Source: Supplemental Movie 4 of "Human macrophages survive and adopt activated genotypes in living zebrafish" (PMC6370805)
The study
The authors inject human monocytes or macrophages into living zebrafish larvae, into the brain or the circulation, and use imaging and gene expression to examine how the human cells and the host respond.

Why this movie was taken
It looks at the host's innate immune cells soon after injection. Human U937 cells (a monocyte cell line, dye-labelled, purple) were injected into the hindbrain of a 2-days-post-fertilization mpx:GFP/flk:mCherry larva (neutrophils green, vessels red). The larva is anaesthetised and mounted on its side in agarose. Top: overview of the larva, with a white box marking the imaged region (scale bar 500 µm). Bottom: that region enlarged, with brightfield (left) and fluorescence only (right); scale bars 50 µm. Each frame is an average intensity projection of a 3D stack, one per minute for 3 h, starting about 1 h after injection. The printed clock (h:min) counts from the start of imaging. Supplemental Movie 3 has the same description.

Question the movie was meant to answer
How do the host neutrophils behave around the injected human cells in the first hours after injection?

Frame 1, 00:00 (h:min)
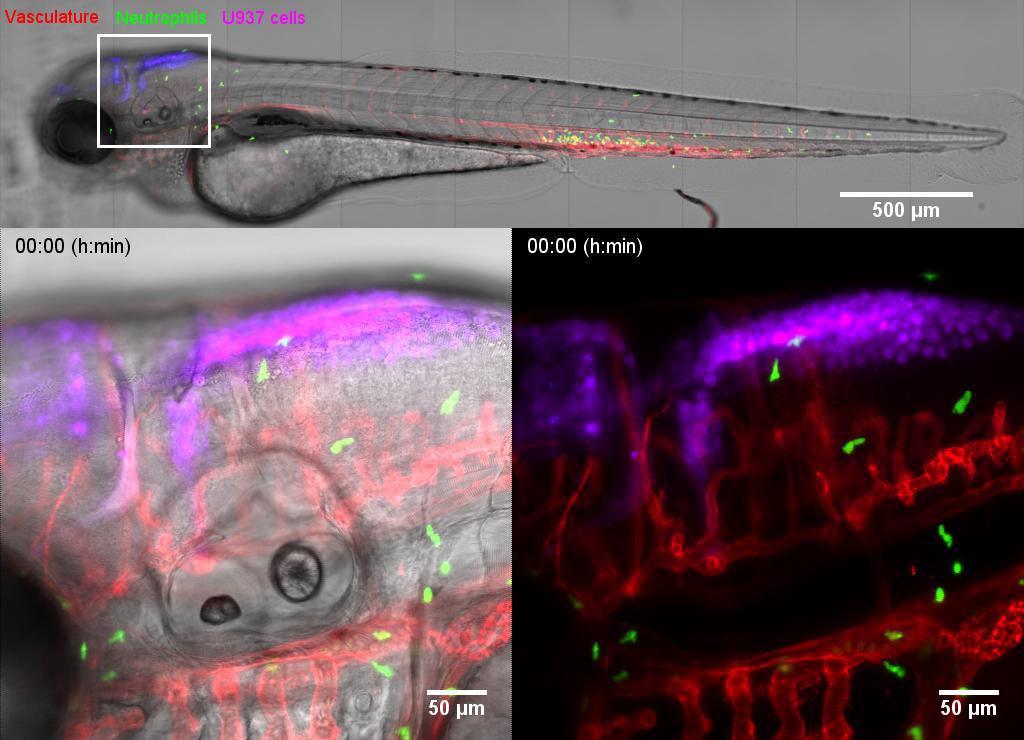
The two-day-old zebrafish larva meets this human graft with innate immunity alone, since functional lymphocytes come much later. Its neutrophils, marked by mpx:GFP, crawl through tissue or ride the blood. In other zebrafish work, wound signals, bacterial products and chemokines such as Cxcl8 draw them to a site. Host macrophages are probably present too but carry no label here. The flk:mCherry endothelium outlines the hindbrain vessels above the ear, with its two otoliths, and the pharyngeal arch vessels below.

About an hour after injection, the U937 cells lie as a dense sheet of round, separate cells along the dorsal hindbrain, probably filling the ventricle, with more label further forward. Most host neutrophils remain in the caudal haematopoietic tissue of the tail. Only a dozen or so are scattered through the head, many elongated or irregular, as crawling cells are. One overlaps the graft and another sits just beneath it, tapering toward it, though a projection cannot prove contact. A row of faint spots in a vessel below the ear is probably one neutrophil carried by flow during the stack.

So recruitment is sparse at this point. The movie will test whether neutrophils gather, linger or attack; the needle wound could also attract them.

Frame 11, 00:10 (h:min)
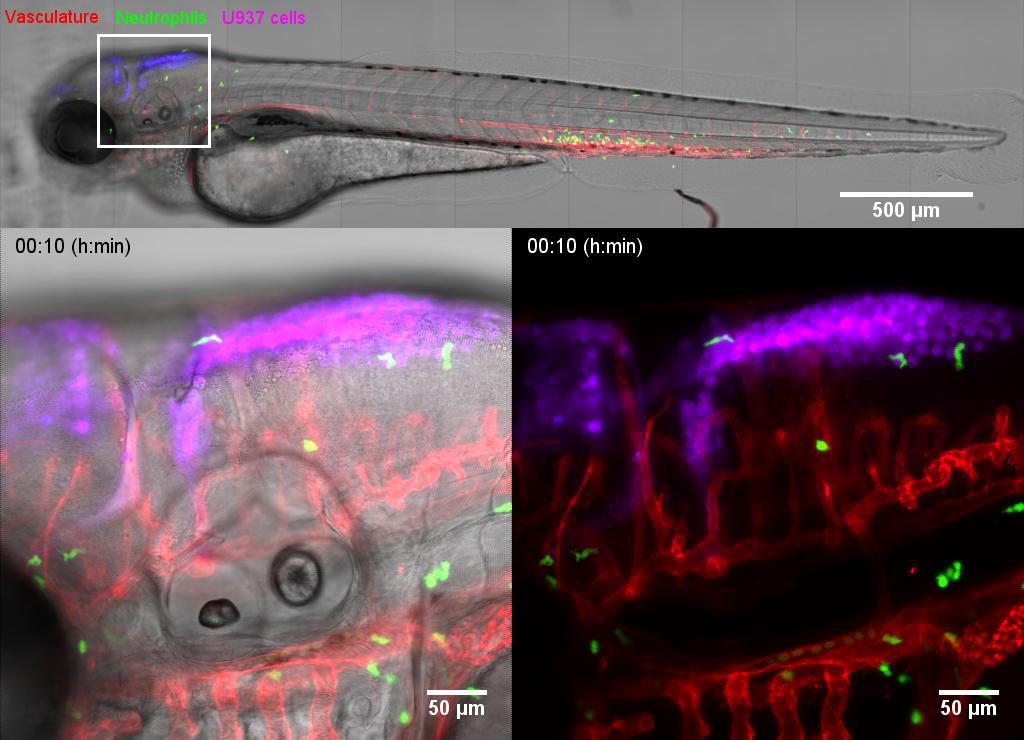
Host neutrophils are probing the graft without stopping, more like surveying than attacking. The cell that had been tapering toward the graft crossed it within about five minutes, reached its dorsal margin, then turned forward to the front end of the sheet. The one already overlapping it crawled tailward along the lower edge, and a third came up from the hindbrain to that same edge. They covered tens of micrometres, with the fastest one-minute steps near 15 µm, and kept changing shape, as actin-driven crawling would produce. The U937 sheet shows no obvious gap or loss of dye where they passed.

Three neutrophils behind the ear drew together, so local gathering is not confined to the graft, and another two or three crawled along the vessels between eye and ear. Another rounded up over a hindbrain vessel, perhaps pausing or changing direction. The row of spots below the ear was absent in between and has returned, supporting brief transits of blood-borne neutrophils. Attraction is plausible, but three cells at the graft could also reflect wound signals or wandering.

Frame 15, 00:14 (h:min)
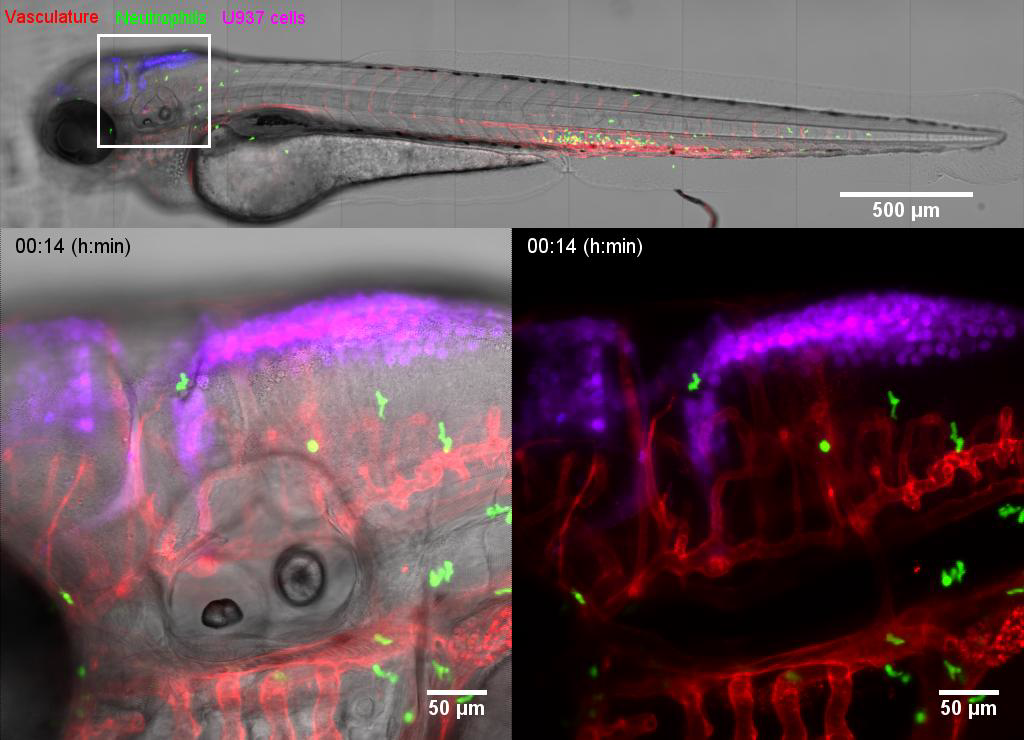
Host neutrophils are now leaving the graft as readily as they came, so contact with the human cells does not hold them. The two at its lower edge turned ventrally and crawled side by side into the hindbrain; the more caudal one covered about 65 µm in four minutes (roughly 15 µm/min) and now overlaps a deep hindbrain vessel. A weak or patchy attractant would explain this, as would random patrol. In zebrafish wounds neutrophils also migrate away again, but four minutes cannot show whether these have been actively released.

The third neutrophil behaves differently: it moved just beyond the front of the sheet, then turned ventrally into the gap above the ventral column of U937 label, perhaps following a local cue or a tissue boundary. The rounded cell over the vessel has barely moved, consistent with a pause or adhesion there. The group behind the ear stays together while its cells keep reshaping. The U937 sheet looks intact, so there is still no sign of killing or uptake.

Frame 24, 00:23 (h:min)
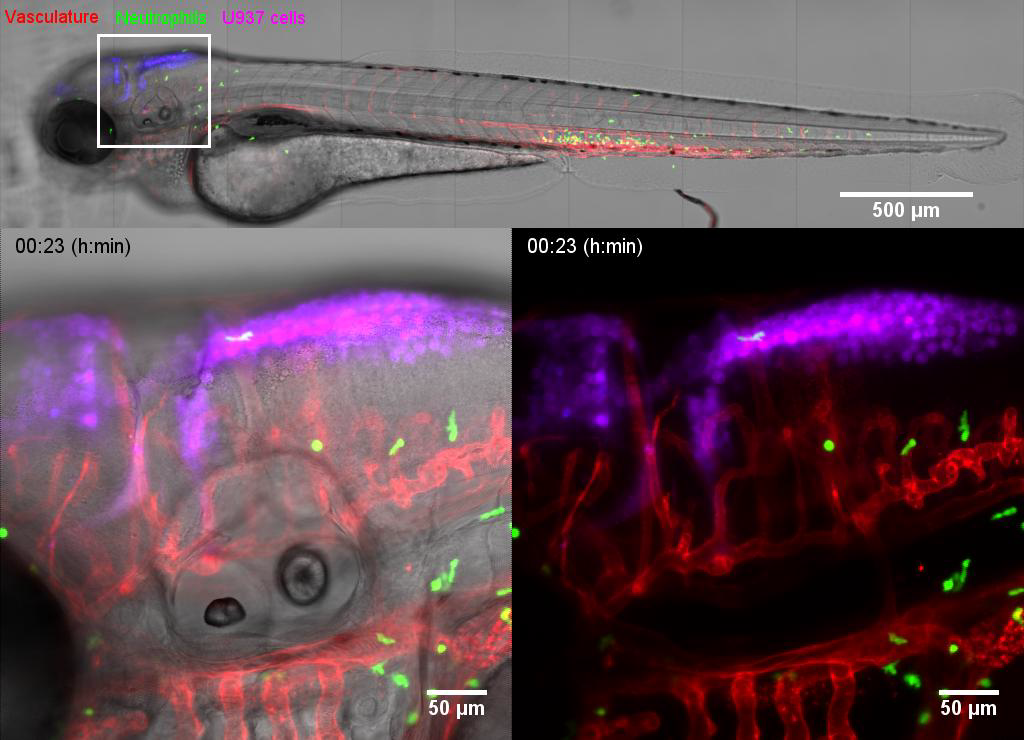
One host neutrophil has now returned to the human cells, so leaving the graft is reversible at the level of a single cell. The third neutrophil first probed forward, away from the graft, at about 6 µm/min, branching and bending as it went. It then reversed around 00:18–00:20 and ran into the front of the U937 sheet at roughly 20 µm/min, stretched long and thin. The switch from branched to streamlined suggests that competing actin protrusions gave way to one dominant front. A cue from the graft or a favourable path along the ventricle margin could cause this. Its overlap with the dye does not show uptake.

The two neutrophils that left moved little after the rostral one's initial ventral step; they reshape beside the hindbrain vessels without returning. The rounded cell over its vessel briefly elongated around 00:20, then rounded up again nearly in place, so it is alive and probably paused or adherent. No clear accumulation or graft damage is visible.

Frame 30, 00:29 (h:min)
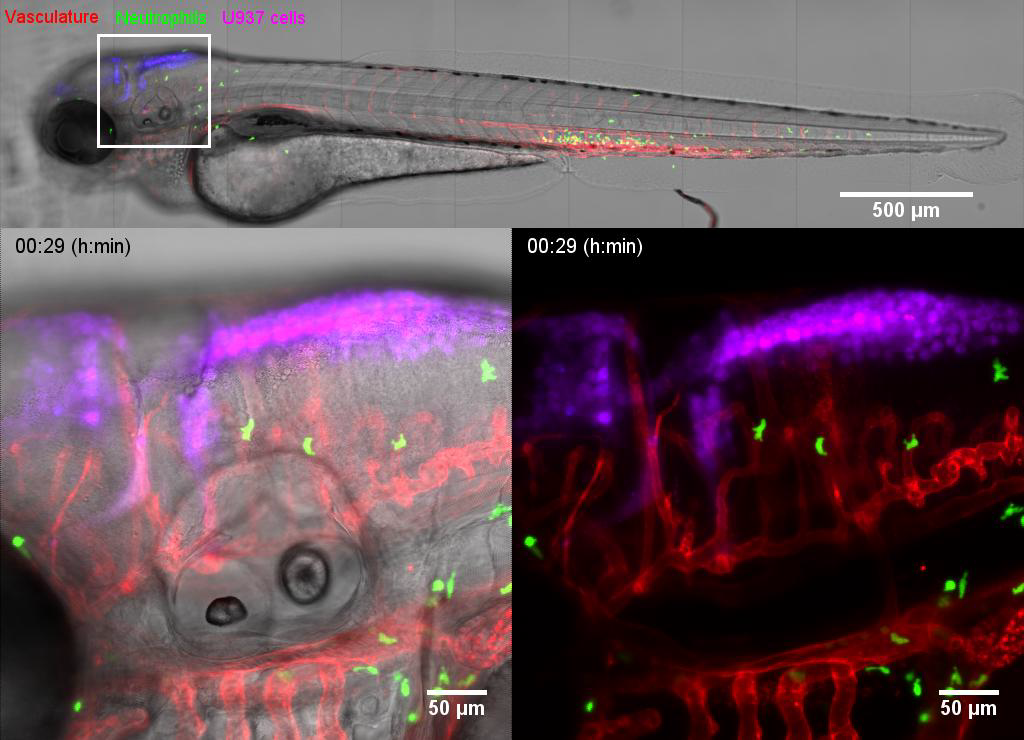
Host neutrophils keep exchanging between graft and brain tissue, with one leaving as another approaches, so the human cells still gain no lasting retinue. The third neutrophil stayed with the U937 sheet only briefly: it moved slightly tailward, emerged from the lower edge around 00:25 as a short wedge, then crawled ventrally about 65 µm in four minutes. Its course overlaps a radial hindbrain vessel, a possible guide, though depth is unresolved. It carries no obvious U937 dye away, which argues against substantial uptake.

Meanwhile the more caudal of the two earlier departers reversed, climbing about 55 µm toward the graft's caudal underside, fastest before 00:26, then slowing as it branched just short of it. This repeated turning fits a weak, local cue, but undirected patrol would look similar.

The rounded neutrophil has put out protrusions and become crescent-shaped with little net displacement, probably repolarising after its pause. The graft shows no visible loss.

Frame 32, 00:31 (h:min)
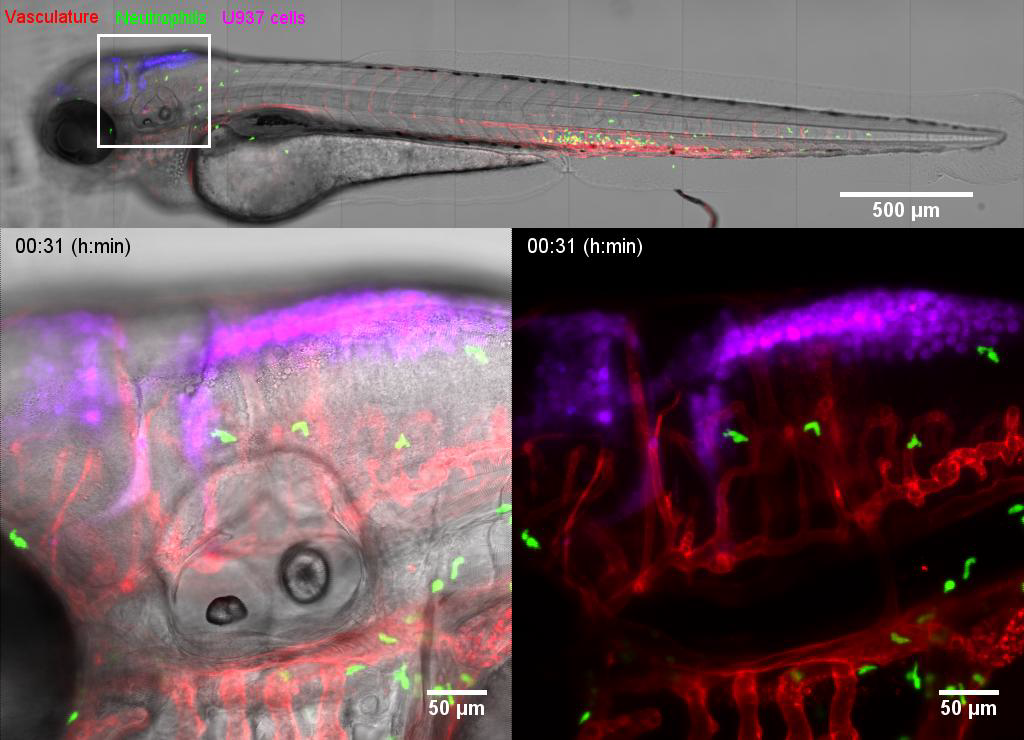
Three host neutrophils have switched to directed crawling at once, two of them back toward the human cells, so visiting the graft remains a repeated, individual choice rather than a settled recruitment. The third neutrophil, which had just gone ventrally, turned almost at a right angle and stretched forward by 00:30. It now presents a ragged front, probably its actin-rich leading edge, at the border of the ventral U937 column, having covered about 20 µm. The caudal returner resumed its approach: it compacted, then elongated rostrally and dorsally, reaching the graft's fuzzy lower margin at nearly 10 µm/min.

The long-paused crescent cell straightened and moved about 15–20 µm dorsally before bending again, supporting the idea that it was repolarising. Its neighbour over the caudal hindbrain vessels only reshapes in place, so no shared signal is moving all of them. Behind the ear, one cell pulls away from its round partner, so that cluster is loosening too. The graft shows no visible loss.

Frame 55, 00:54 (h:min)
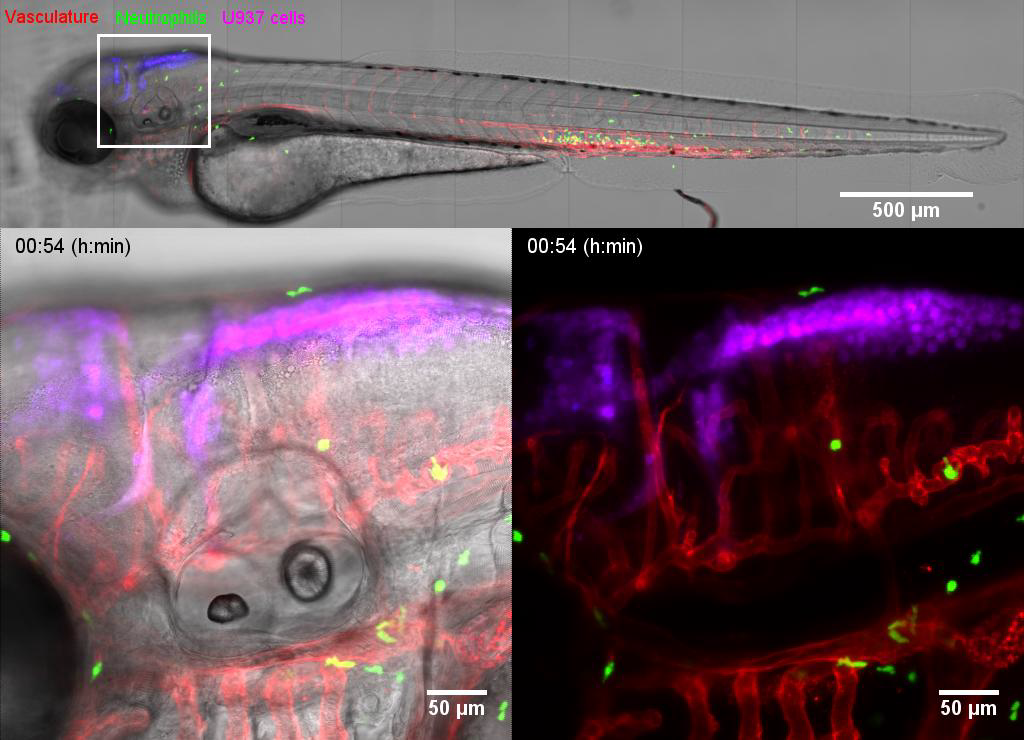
Only one host neutrophil now patrols the human cells actively; the others nearby have withdrawn or stalled, so attraction still does not build into accumulation. The third neutrophil overlapped the ventral U937 column at 00:32–00:34, rounded the front of the sheet by about 00:39 and crawled tailward along its dorsal margin at roughly 15 µm/min. It overlapped the sheet from about 00:47 to 00:52 and is back at the dorsal edge. This contour-following suggests guidance by a tissue surface, perhaps the ventricle roof, though graft cues or the needle wound could also hold it there.

The caudal returner skirted the lower margin until about 00:35, then retreated ventrally, reaching the caudal hindbrain vessels by 00:43. There it and its neighbour have given way to one rounded, knobbly mass: they may overlap, or one may have left. The former crescent cell stayed nearby and has rounded up again, probably pausing. Behind the ear, the round neutrophil remains fixed while others move, suggesting adhesion or inactivity. The graft shows no evident killing or loss.

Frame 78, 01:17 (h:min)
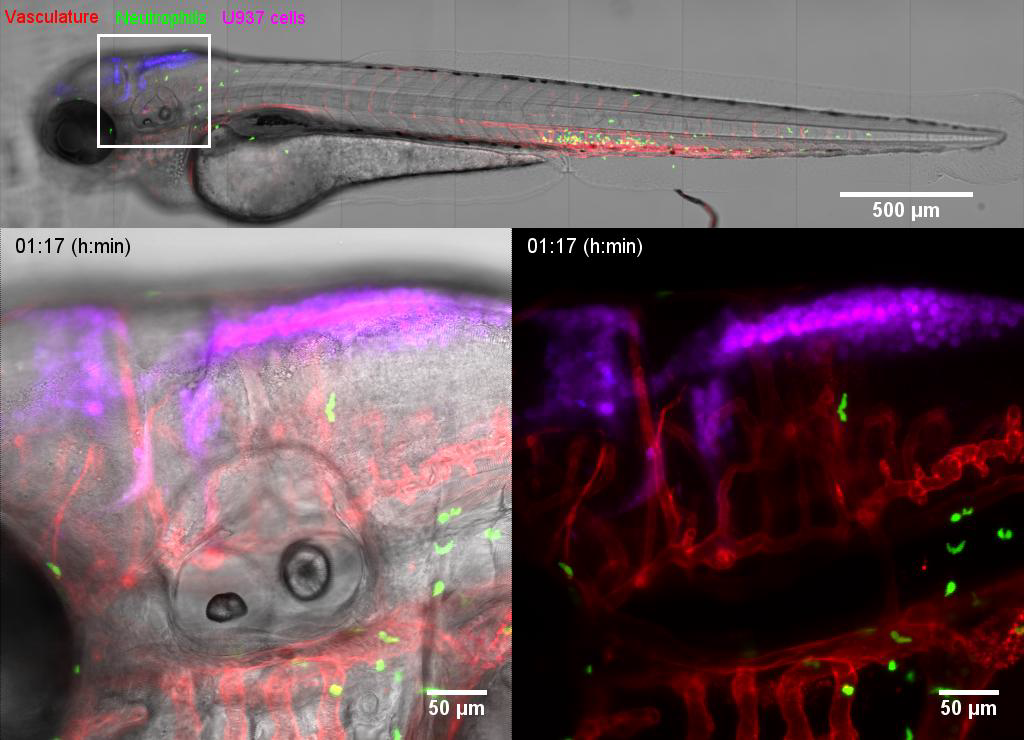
Host neutrophils have drawn back from the human cells just over two hours after injection: none overlaps the graft and the hindbrain below it is sparser than before. The patrolling neutrophil crawled forward along the dorsal margin until about 00:58, then faded from view. A faint cell there now could be the same one near the edge of the imaged depth.

The long-paused round neutrophil repolarised after 01:02. It elongated and climbed, at first at roughly 10 µm/min and then more slowly, but turned ventrally after 01:14, about 25 µm short of the sheet. This argues against a strong attractant gradient from the graft, though patrol or a weak cue both fit.

The knobbly mass resolved into two cells, so it was indeed an overlap. They left the hindbrain vessels ventrally and stay close together behind the ear, where a third approached from the trunk side. That group holds only about one cell more than earlier, so this is turnover rather than strong gathering; a shared local cue or tissue route could explain it. The round neutrophil below them remains fixed. The U937 sheet keeps its shape while its dye fades gradually, with no visible sign of attack.

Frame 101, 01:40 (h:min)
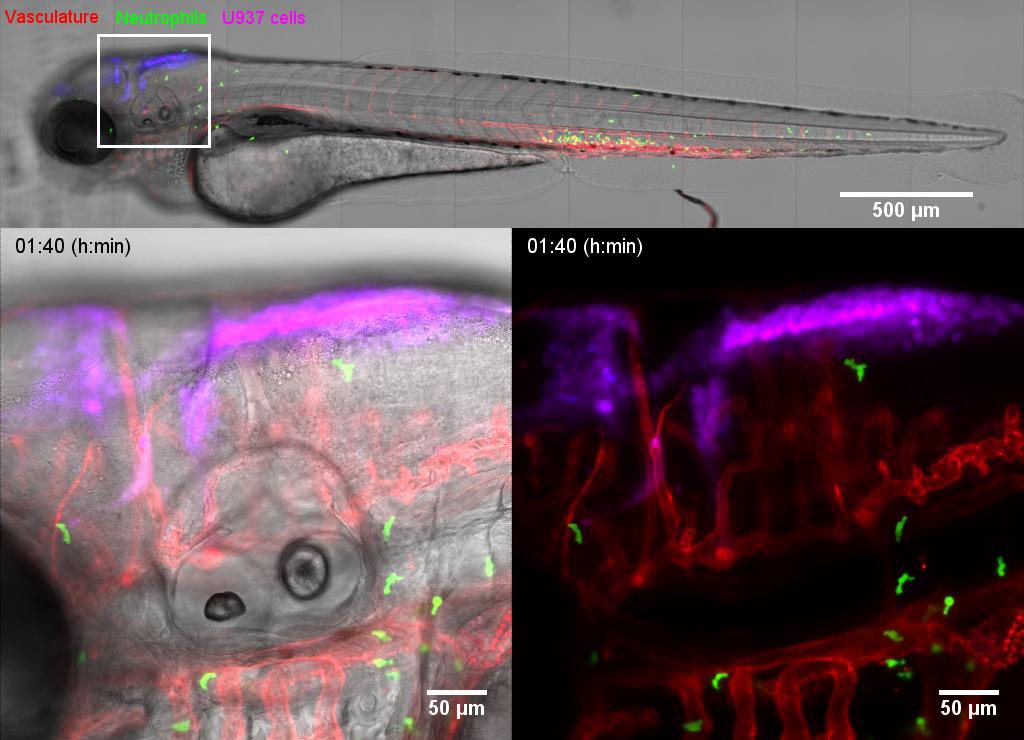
Host neutrophils are loosening from their group behind the ear and surveying the hindbrain again, still without settling on the human cells. The neutrophil that had turned away rounded up about 30 µm further ventrally by 01:21, then wandered and branched beside the vessels. A second left the group and climbed across the caudal hindbrain vessels, passing above them by 01:34–01:36. The two then swapped roles without meeting: the first climbed about 50 µm after 01:37 at roughly 17 µm/min and lies, branched, about 15–20 µm below the graft, while the second turned back across the vessels to the tissue behind the ear at a similar speed. Opposite choices by near neighbours fit patrol or a weak cue better than a strong gradient.

The long-fixed round neutrophil stayed put until 01:36, then shifted slightly and formed a tail-like extension, so it is alive and probably repolarising rather than inactive. The U937 dye has faded along the whole sheet, and the sheet has thinned most at its caudal end. No neutrophil has been there, so dye loss, rearrangement or a depth shift is likelier than neutrophil attack.

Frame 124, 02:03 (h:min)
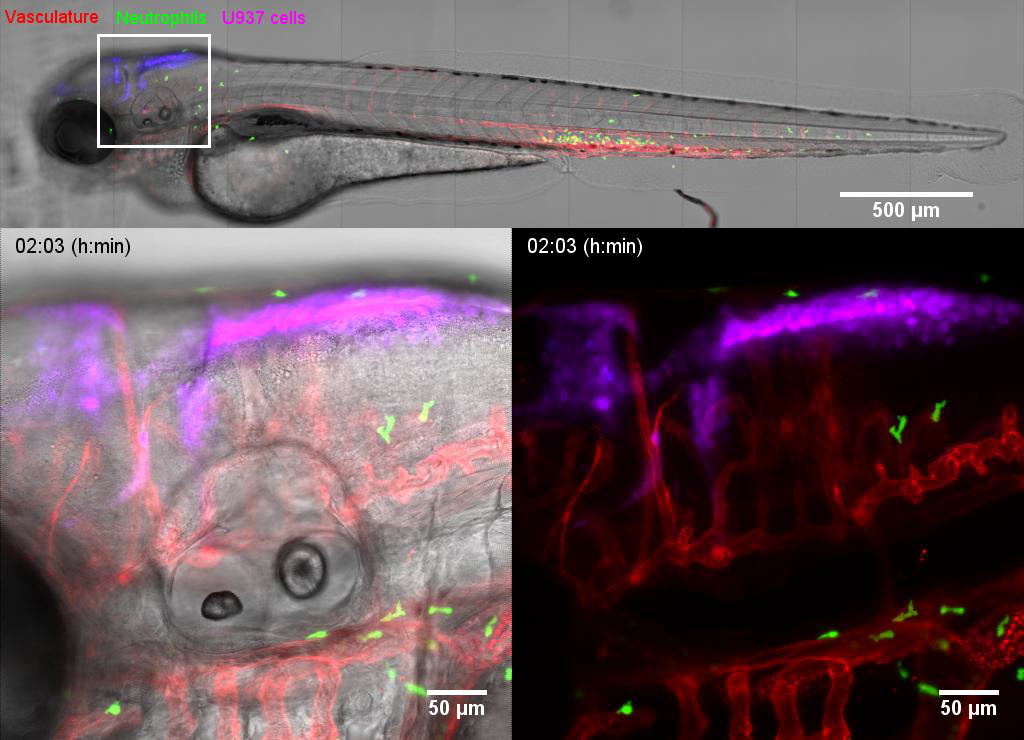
Host neutrophils are visiting the graft again, and several now line its dorsal margin instead of settling among the human cells. The branched neutrophil waiting below the graft entered the U937 sheet by 01:44 and crawled tailward through or over it at roughly 12 µm/min. It dipped to the lower edge at 01:52, was back over the sheet by 01:55, reached the dorsal margin by 01:57 and then crawled forward along it, so it has stayed at the graft for about twenty minutes. By 02:03 there were about four bright or faint neutrophils along that margin, one of them crawling tailward toward it. The roof tissue, skin or needle wound could be guiding them, as could a graft cue.

Two more neutrophils, probably from the group behind the ear, crossed the hindbrain vessels. The later one climbed about 70 µm in four minutes, and both now lie some 60 µm below the graft. The round neutrophil reshaped but stayed in place, so its repolarisation has not led to migration. The U937 sheet has faded further and is a little thinner, with no gap along the visitor's path.

